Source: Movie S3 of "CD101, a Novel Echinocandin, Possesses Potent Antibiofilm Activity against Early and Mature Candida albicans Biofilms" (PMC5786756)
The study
The authors grow biofilms of the fungus C. albicans (clinical strain SC5314) on silicone elastomer catheter discs and test CD101, an antifungal of a class that targets β-1,3-glucan synthase, a cell wall enzyme, on early and mature biofilms.

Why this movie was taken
It is the high-magnification (×63) view of drug-treated cells; other movies show an untreated control and a ×20 view. Blastospores (yeast forms) adhered to the disc for 90 min, then 0.25 µg/ml CD101 was added and the disc was kept at 37°C. Single-panel, greyscale phase contrast on an inverted microscope, with no fluorescent marker. Filming runs from 0 to 16 h; frame interval not stated, no clock or scale bar visible in the frames supplied. Yellow-headed arrows were added by the authors to mark places of interest.

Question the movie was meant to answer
Do growth and shape of adhered cells and hyphae change during exposure to CD101, and if so, how, when and where?

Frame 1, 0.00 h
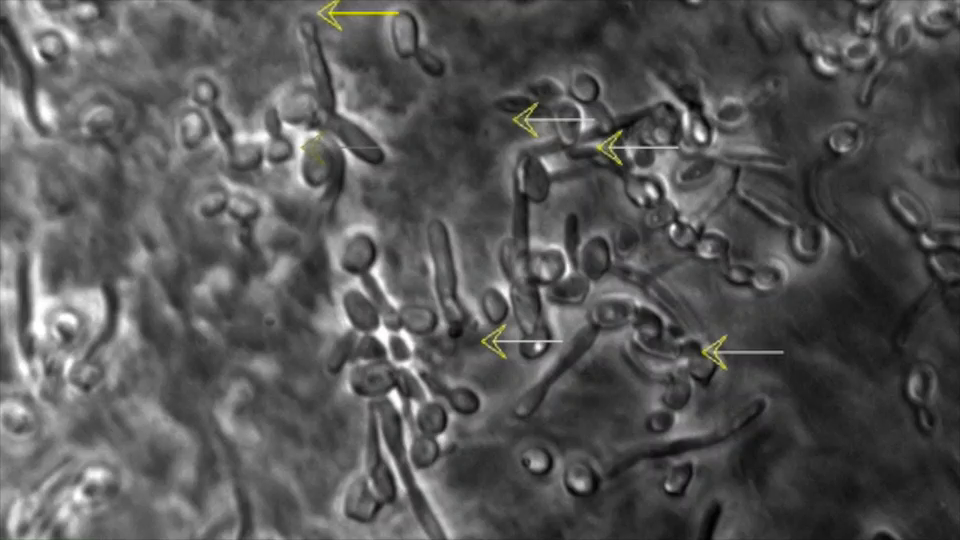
Candida albicans yeast cells have settled on silicone and begun building a biofilm, and many have already switched to filamentous growth. Ovoid mother cells carry slender germ tubes, some several cell lengths long, while others remain budding yeast in chains and clusters. That is substantial outgrowth for cells given 90 minutes to adhere, so germination was probably well under way before or around drug addition.

A hypha elongates at its apex, where secretory vesicles deliver membrane and wall-building enzymes. Turgor pushes the tip outward while glucan synthase, a membrane enzyme, spins β-1,3-glucan that is cross-linked with chitin and mannoproteins into a load-bearing wall. The side walls stiffen, so the tube stays narrow and grows forward. CD101 inhibits this synthase, and the test is whether tips then stall, swell or burst, and whether yeast cells still bud and separate. In other work, echinocandins damage wall mainly where it is being made, so growing tips and bud necks should be most vulnerable.

For now most cells have intact outlines and dark, dense cytoplasm, with no clear lysis. A few tubes end in slightly rounded, widened tips, which could be early wall weakening or simply new buds; one frame cannot show which tips are growing.

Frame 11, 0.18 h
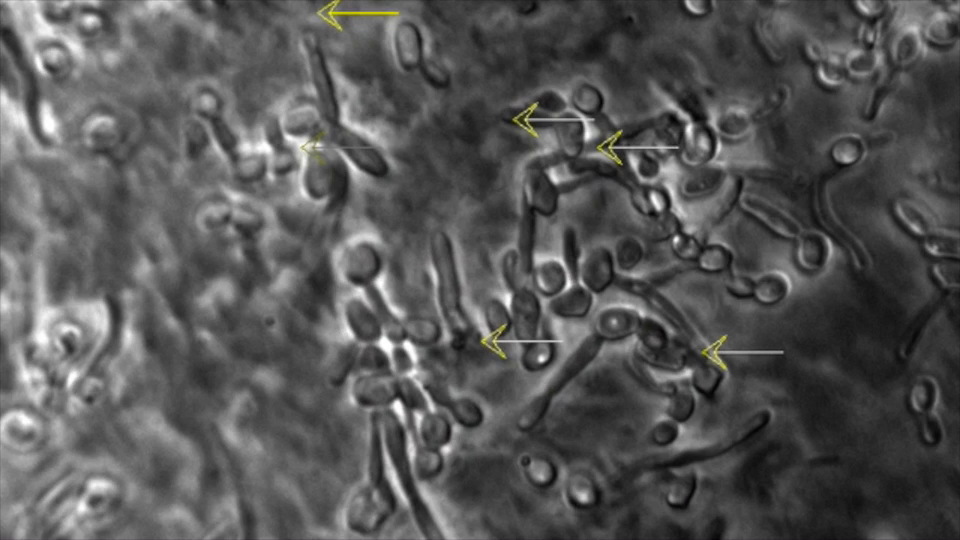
The adhered cells show no clear growth, swelling or death over this interval. Germ tubes keep the same length relative to their mother cells, the rounded tips have not ballooned, and the budding chains stay joined with dense cytoplasm. The whole group shifts together and the focus changes, which accounts for cells that seem fuller or brighter.

In other work on silicone at about 37°C, C. albicans hyphae extended by roughly 0.4 µm per minute (PMC7643834), so ten minutes of free growth should add several micrometres, close to one yeast-cell length. The in-focus tube beside the lower central arrow gains nothing measurable. In the study's untreated control, by contrast, tubes emerge and lengthen within the first hour. CD101 may therefore already be stopping growth at the apex, although the interval holds only two separate pictures, and a tube that was not growing beforehand would look the same. Intact outlines suggest that the wall laid down before treatment still bears turgor, as expected if the drug blocks new glucan rather than dissolving existing wall.

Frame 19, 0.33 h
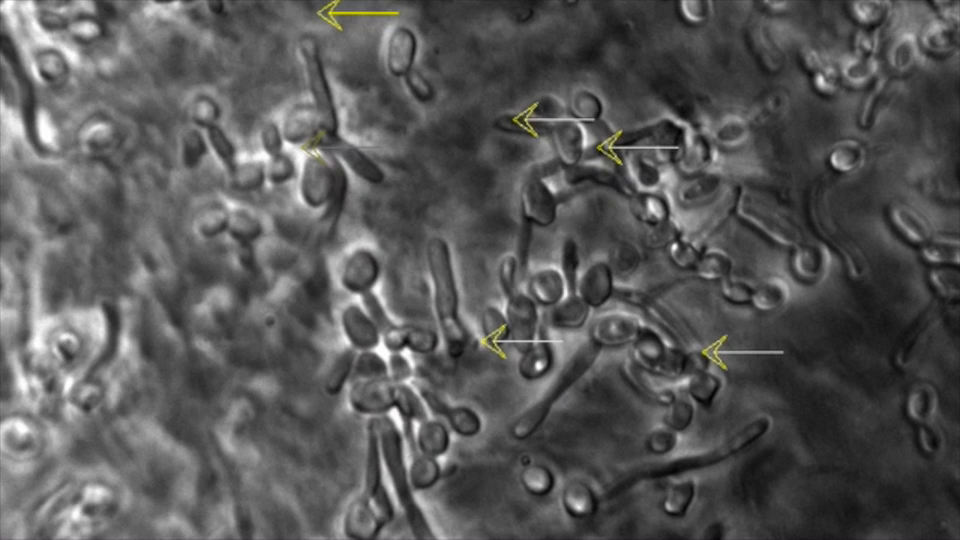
The first Candida cell now seems to lose turgor, while growth elsewhere stays stalled. In the left cluster a smooth oval cell becomes about a fifth shorter and lumpy in one step, and the small bud-like cell joined to it turns bright. Its neighbours keep their outlines in the same focal plane, so refocusing alone does not explain it. Probably the wall gave way near the junction, where new wall is made, though failure within twenty minutes is early: C. albicans hyphae in caspofungin first lysed only after about four hours (PMC12884456). A cell damaged before treatment could look the same. The long germ tubes keep their length and width as far as focus allows, and no tip balloons.

The sharper view shows one germ tube beside an authors' arrow ending at its base in a pale segment and a small, dark, compact body instead of a plump mother cell. This could be a compartment that has lost its cytoplasm, or a collapsed mother cell, while the rest of the tube stays dense, perhaps sealed off by a septum. It was already there in the previous frame, so it is not a new event, and overlap with an out-of-focus cell could mimic it.

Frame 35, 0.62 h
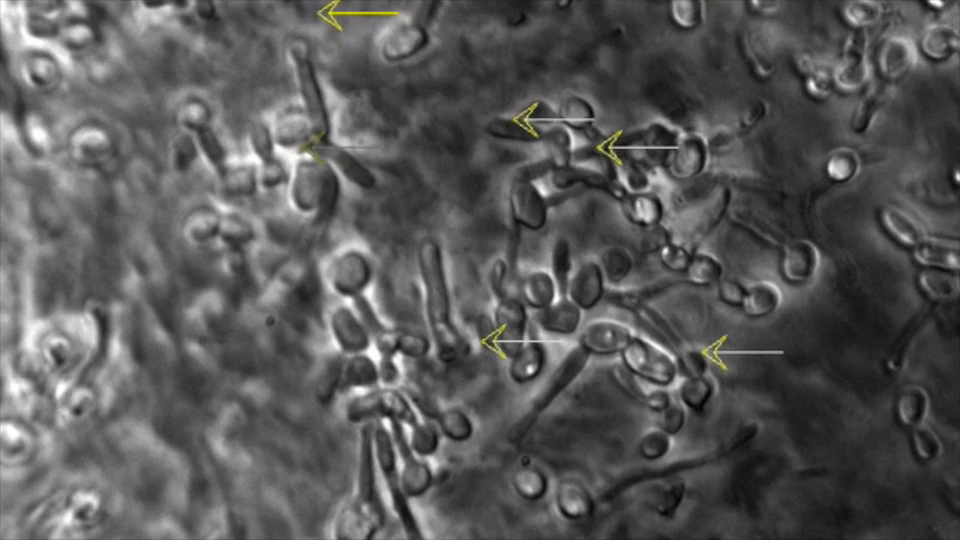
A second Candida cell in the left cluster collapses between 0.33 and 0.47 h, while most of the population simply fails to grow. The large oval cell low in that cluster loses its smooth outline and becomes a narrower, irregular dark body, just after its neighbour shrank. Two failures in the same crowded group could reflect young cells still building wall, but the drug cannot be separated from earlier damage here.

The upright germ tube and the long hypha below the central cluster keep their lengths, with no tip ballooning. At rates measured on silicone (PMC7643834), unhindered hyphae would by now have gained more than ten micrometres, so the case for early arrest is stronger. Some tubes have faded through defocus, not lysis.

Near the uppermost arrow, a mother cell with a short outgrowth held still until late in the interval, then reoriented so that its tube points the opposite way. It was probably only loosely attached and pivoted on the silicone, although a drifting germling could have replaced it. Growth could not turn it so quickly.

Beside the lower right arrow, one oval cell becomes broader and sharper in outline. Swelling from a weakened wall is possible, though refocusing or a slight roll could contribute. The pale tube base persists without spreading.

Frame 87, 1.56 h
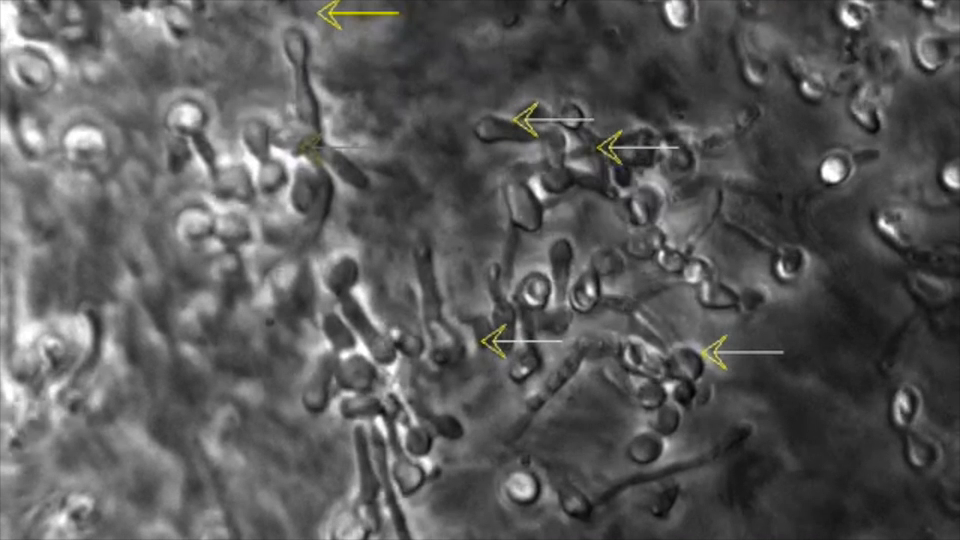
The wall is now probably failing in individual Candida cells, while some tips widen rather than elongate normally. Just below the central cluster, the mother cell of the long hypha loses its smooth oval outline early in the interval and its tube turns granular and segmented; the adjoining oval cell swells to 0.94 h, then shrinks and becomes irregular. The tube beside the lower central arrow follows between 0.80 and 0.94 h: its smooth rounded tip disappears and its outline turns dark and ragged, while upright tubes nearby stay unchanged in the same plane. Later the pale base of that tube begins to bulge around the dark body, so base and tube behave as separate compartments, perhaps divided by a septum. Two more cells change from dense to bright and hollow-looking. Such staggered timing favours membrane rupture and cytoplasmic loss over a focus change, although refocusing does affect the field.

The upright germ tube shows a rounded, bulb-like tip that widens, and the tip beside the upper central arrow looks blunter by the end. Probably, turgor and continued membrane delivery expand an apex lacking enough β-1,3-glucan, so growth is misdirected rather than simply arrested. The previously reoriented germling disappears between 1.09 and 1.25 h, supporting weak attachment.

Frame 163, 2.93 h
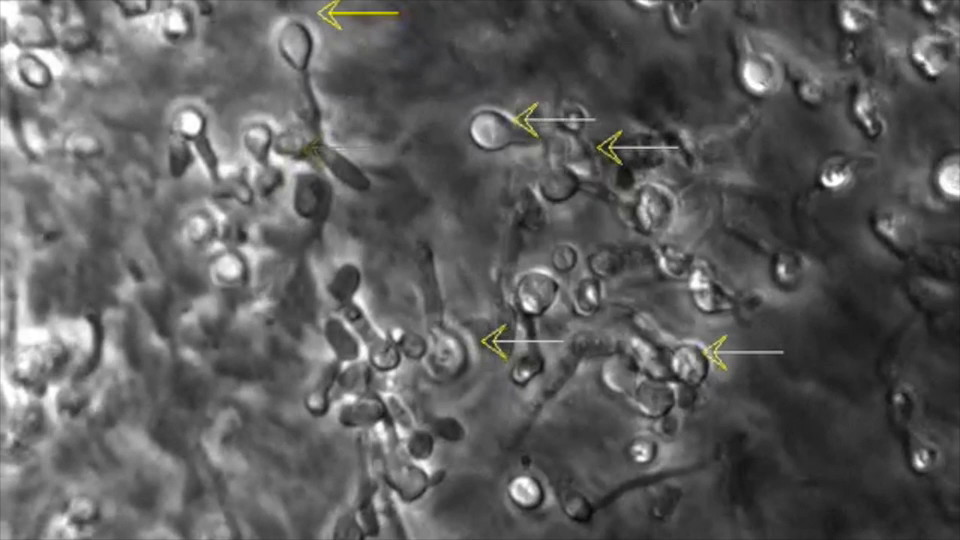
Weak growth sites in Candida are now ballooning, and some cells collapse after swelling. The tip beside the upper central arrow inflates steadily from a blunt end into a pale sphere about 1.7 times as wide, while its stalk stays narrow; the upright tube's bulb also widens without much extension, and a dark cell at the lower right arrow grows by about two fifths in diameter. Turgor is probably stretching new, glucan-poor wall while older side wall holds. As a sphere widens, wall tension rises at the same pressure, so swelling tends to reinforce itself. The paling suggests vacuole enlargement or diluted cytoplasm.

The pale tube base beside the lower central arrow swells into a broad, round, granular body, so my earlier idea of an emptied or collapsed compartment was probably wrong.

Other cells fail one by one. A club-shaped tip near the centre rounds up to 2.17 h, then shrinks to a small ring by 2.32 h, consistent with rupture. A bright round cell with a short outgrowth, at the right of the group, condenses between 2.03 and 2.17 h, and another beside the bottom germling shrinks by 2.46 h. In the left cluster, a round cell loses its outline by 1.85 h, and a neighbouring tube later pales around a dark remnant. Such uneven timing probably reflects differences in wall age and growth state.

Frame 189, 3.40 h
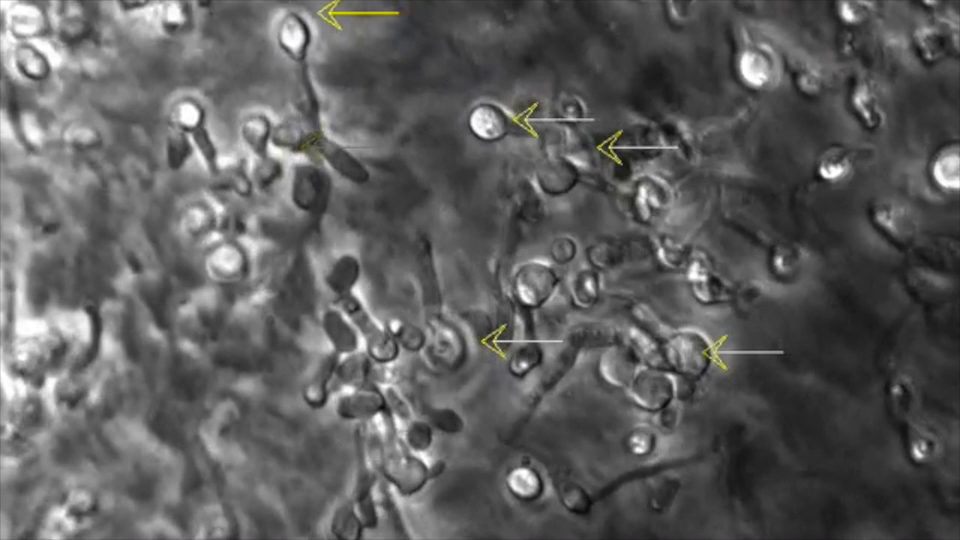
Candida tips that had been ballooning now fail, and they do so abruptly after hours of slow swelling. The sphere beside the upper central arrow keeps enlarging until 3.17 h, then by 3.24 h is a smaller, bright, granular body. The upright tube's bulb follows between 3.24 and 3.40 h, while a round cell right of the third arrow crumples into an irregular bright remnant at about the time the first tip fails. Nearby cells keep their appearance, so refocusing is unlikely to explain this.

Probably the stretched, glucan-poor wall or its membrane gave way, turgor dropped, and the elastic wall recoiled around condensed contents. No expelled cytoplasm is visible, so a small leak fits as well as open bursting. The upright tube's stalk stays dark and narrow, suggesting that its older wall holds and that the damage has not emptied it, perhaps because a septum isolates it.

Other cells are still inflating. Beside the lower right arrow, the cell that was dark and compact when the adjoining oval one collapsed is now a broad, pale sphere, still slightly widening. In the small group at the far left, one cell gains about a third in bright area during this interval. So the population is not failing in step.

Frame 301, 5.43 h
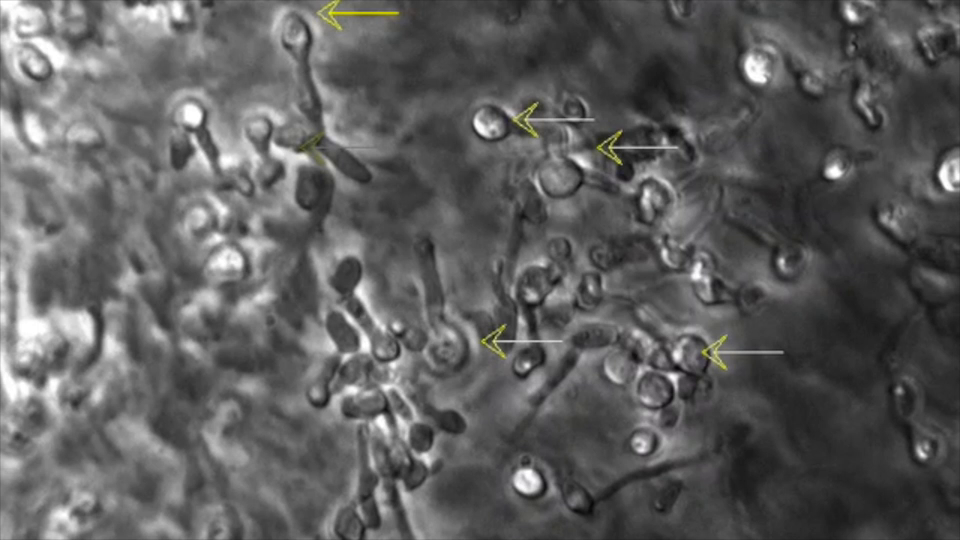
Several swollen Candida cells collapse almost together between 3.40 and 3.75 h, after which the population becomes almost static. The large round cell in the middle of the central cluster shrinks into an angular, condensed body, and its small neighbour ends up closer, probably pulled in as the shared wall recoiled. Around the lower right arrow three neighbours lose volume within two pictures: a round cell below, then a crescent-shaped one and the big pale sphere, which loses about a sixth of its width. A pale bulge low in the left cluster disappears in the same interval. Focus is steady here, so these are real losses of turgor. The swollen cell at the far left peaks near 3.9 h, then crumples more gradually over about an hour, which fits a slow leak better than a burst.

The tips that failed earlier do not re-expand or sprout, consistent with lasting loss of turgor, and no hypha clearly elongates. The swollen tube base at the lower central arrow persists, so ballooning does not always lead quickly to rupture; its wall may have reached a balance with a lowered turgor. Near the third arrow, one cell looks rounder and paler, possibly the next to swell. The slowdown probably means that the cells with the most newly made, glucan-poor wall failed first.

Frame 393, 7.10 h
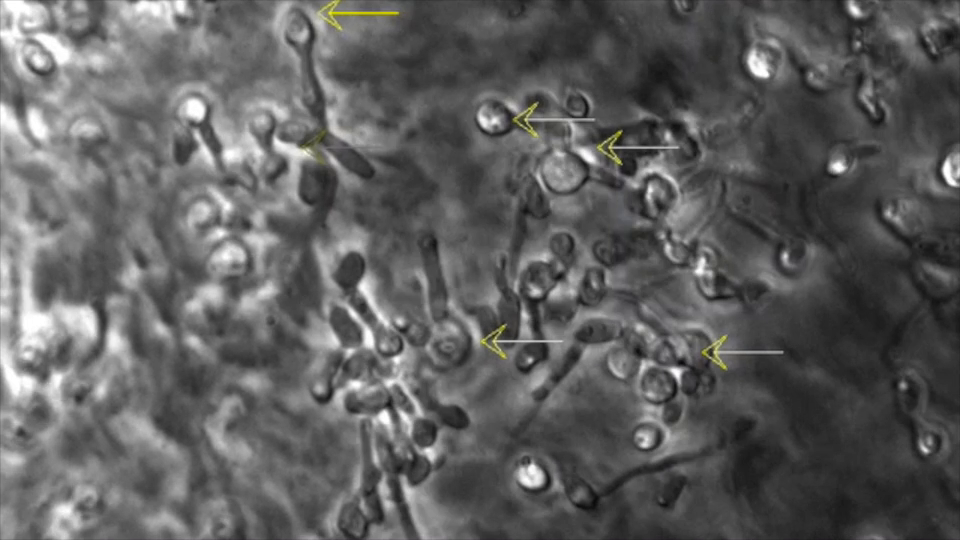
The population stays almost arrested, with clear swelling now confined to one Candida cell. The cell beside the third arrow continues the rounding suspected earlier, becoming a slightly broader, paler sphere by 7.10 h while its attached tube stays narrow. Its wall is probably still yielding to turgor, and this slow gain suggests that weakening continues even where new growth is minimal, perhaps through ordinary wall remodelling without glucan replacement.

The bright round cell with a short outgrowth, which condensed near 2.2 h, seems to change shape around 6.0–6.5 h, but it alternates between the same two appearances as the focal plane moves back and forth. The group at the lower right arrow alternates in the same way. Neither is a new loss of turgor.

The swollen tube base persists, the failed tips neither reinflate nor resprout, and no hypha clearly elongates. The left-hand cells change mainly in focus. That stability is consistent with lasting growth arrest, but phase contrast cannot show which intact-looking cells remain alive.

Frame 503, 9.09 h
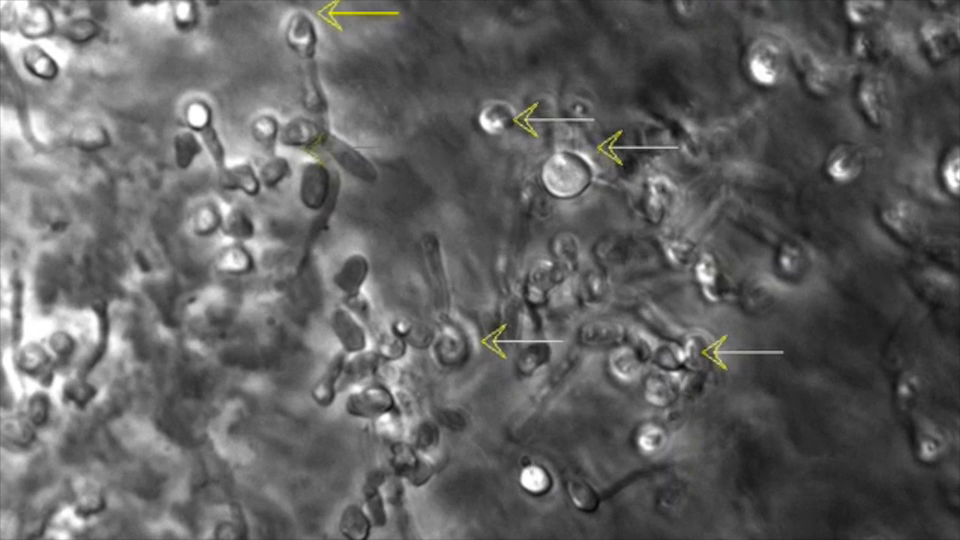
The Candida population is nearly static, with no convincing new rupture, but one cell is still creeping larger. The sphere beside the third arrow gains about a twentieth in diameter over these two hours, from a smooth outline to a slightly broader smooth outline, and its contents look paler. That is a small change, near the limit of what focus shifts allow, but it continues the earlier trend. Its wall is probably yielding far more slowly than those of the tips that failed within about four hours. Turgor may have dropped, or extra chitin may be supporting the wall: in other work low echinocandin doses stimulated chitin synthesis and helped C. albicans survive (PMC2271054). The movie cannot separate these, nor show whether the cell is alive.

The failed upright tip and the one beside the upper central arrow stay compact, the swollen tube base persists, and no hypha demonstrably extends. Hyphae that seem to shorten, and left-hand cells that seem to emerge by 9.09 h, mainly reflect a new focal plane. The group at the lower right arrow likewise changes and returns with focus.

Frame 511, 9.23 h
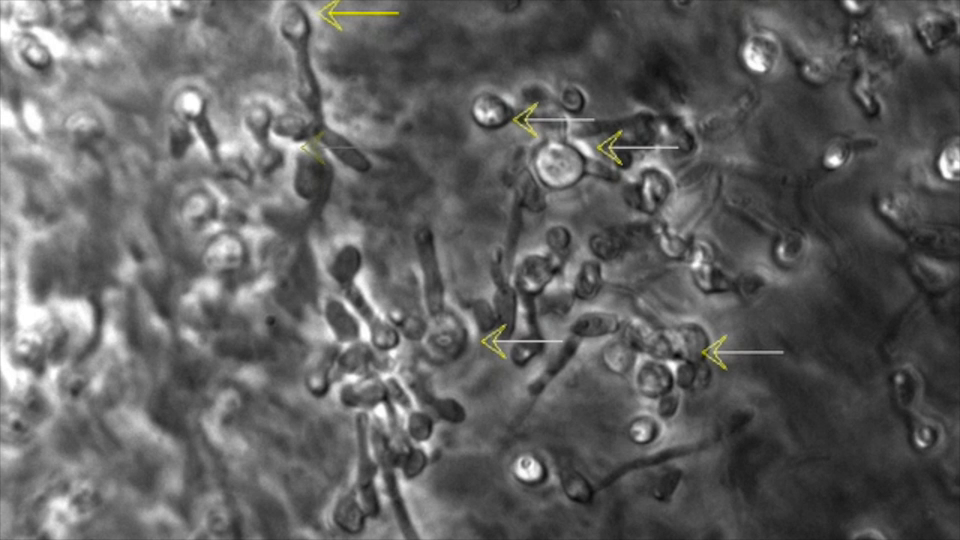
The Candida population shows no convincing growth, new ballooning or rupture over these eight minutes; the widespread change comes from a new focal plane. Filaments that seem to appear below the central cluster, and the longer tube on the germling near the bottom, were probably already there. That tube would otherwise have gained about two cell widths, several times faster than even untreated hyphae normally extend.

The large sphere beside the third arrow keeps nearly the same diameter, and its narrow stalk is now clearer, so its wall still holds a rounded shape. The swollen tube base persists, and neither failed tip resprouts. The pale cell in the left cluster looks broader, but its defocused halo makes real swelling doubtful.

The refocusing shows that much of the filament network lies at other depths. This limits my earlier statements about arrest to the cells in focus: many tubes keep narrow, continuous outlines, probably supported by older glucan-rich wall, though their viability is unknown.

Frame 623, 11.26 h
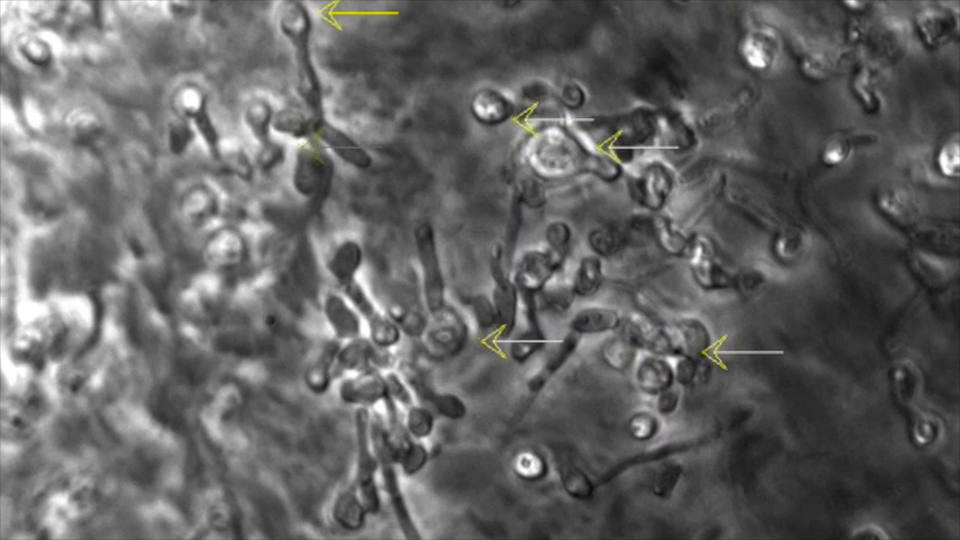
The large Candida cell beside the third arrow keeps swelling, now fast enough to notice, while its neighbours stay almost static. Its outline widens by nearly a tenth over these two hours, and the junction with its narrow stalk opens so that the whole cell becomes pear-shaped. Its contents turn coarser, with dark specks that change position between pictures inside a bright margin. Probably turgor is still stretching a wall that gets too little new β-1,3-glucan, and the specks are granules or vacuole fragments in a dilute interior. An enlarging body argues against a leak, which should let it shrink.

Any support from compensatory chitin therefore slows this cell's expansion without stopping it. That it widens at the stalk junction suggests that weakening now reaches the shoulder of the older tube wall, although tilt of the cell could exaggerate the pear shape.

The swollen tube base persists, failed tips do not resprout, and no in-focus hypha clearly elongates. The stalk looks longer because it comes into focus and the junction has shifted, so I would not call it regrowth.

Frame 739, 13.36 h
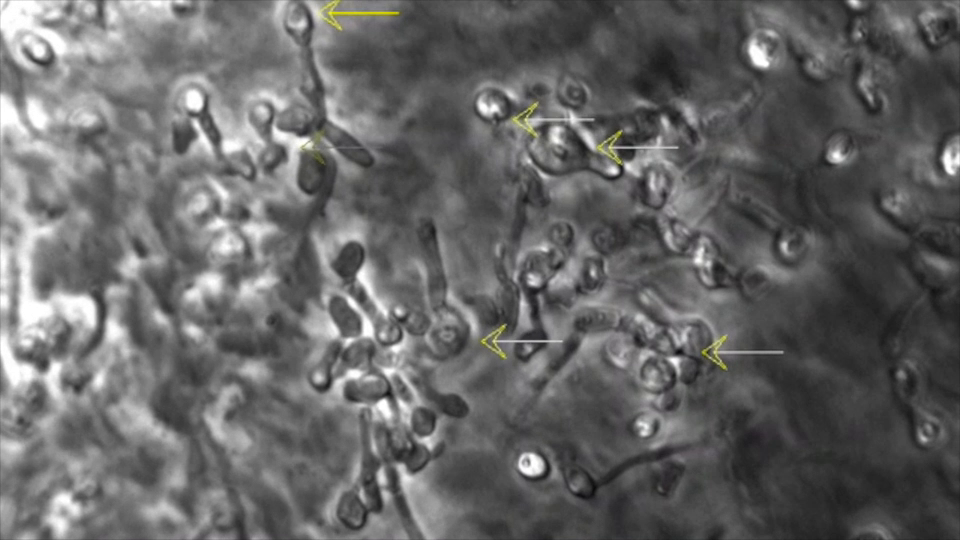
The large swollen Candida cell beside the third arrow finally fails, abruptly, between 11.98 and 12.16 h. Until then it goes on widening into a broad, pale pear shape, fastest just before the end. At 12.16 h its bright margin is gone, the flank opposite the stalk has lost its smooth outline, and granular, string-like material lies along that flank. The interior dims further by 12.3 h, and the material fades over the following half hour or so. Neighbouring cells look the same before and after in the same focal plane, so this is a real event. Probably the stretched wall split on that side, turgor was lost, and contents spilled or drew together into strands.

The rest of the wall does not shrink to a small remnant. The lower contour and the stalk keep most of their shape around condensed contents, as expected if chitin and older glucan-rich wall remain. This differs from the earlier tips, which shrank to compact bodies. Failure after many hours of slow swelling suggests that any compensatory wall strengthening was not enough for this cell.

The swollen tube base at the lower central arrow still holds, earlier failed tips do not resprout, and no in-focus hypha clearly extends; late fading of some tubes is defocus.

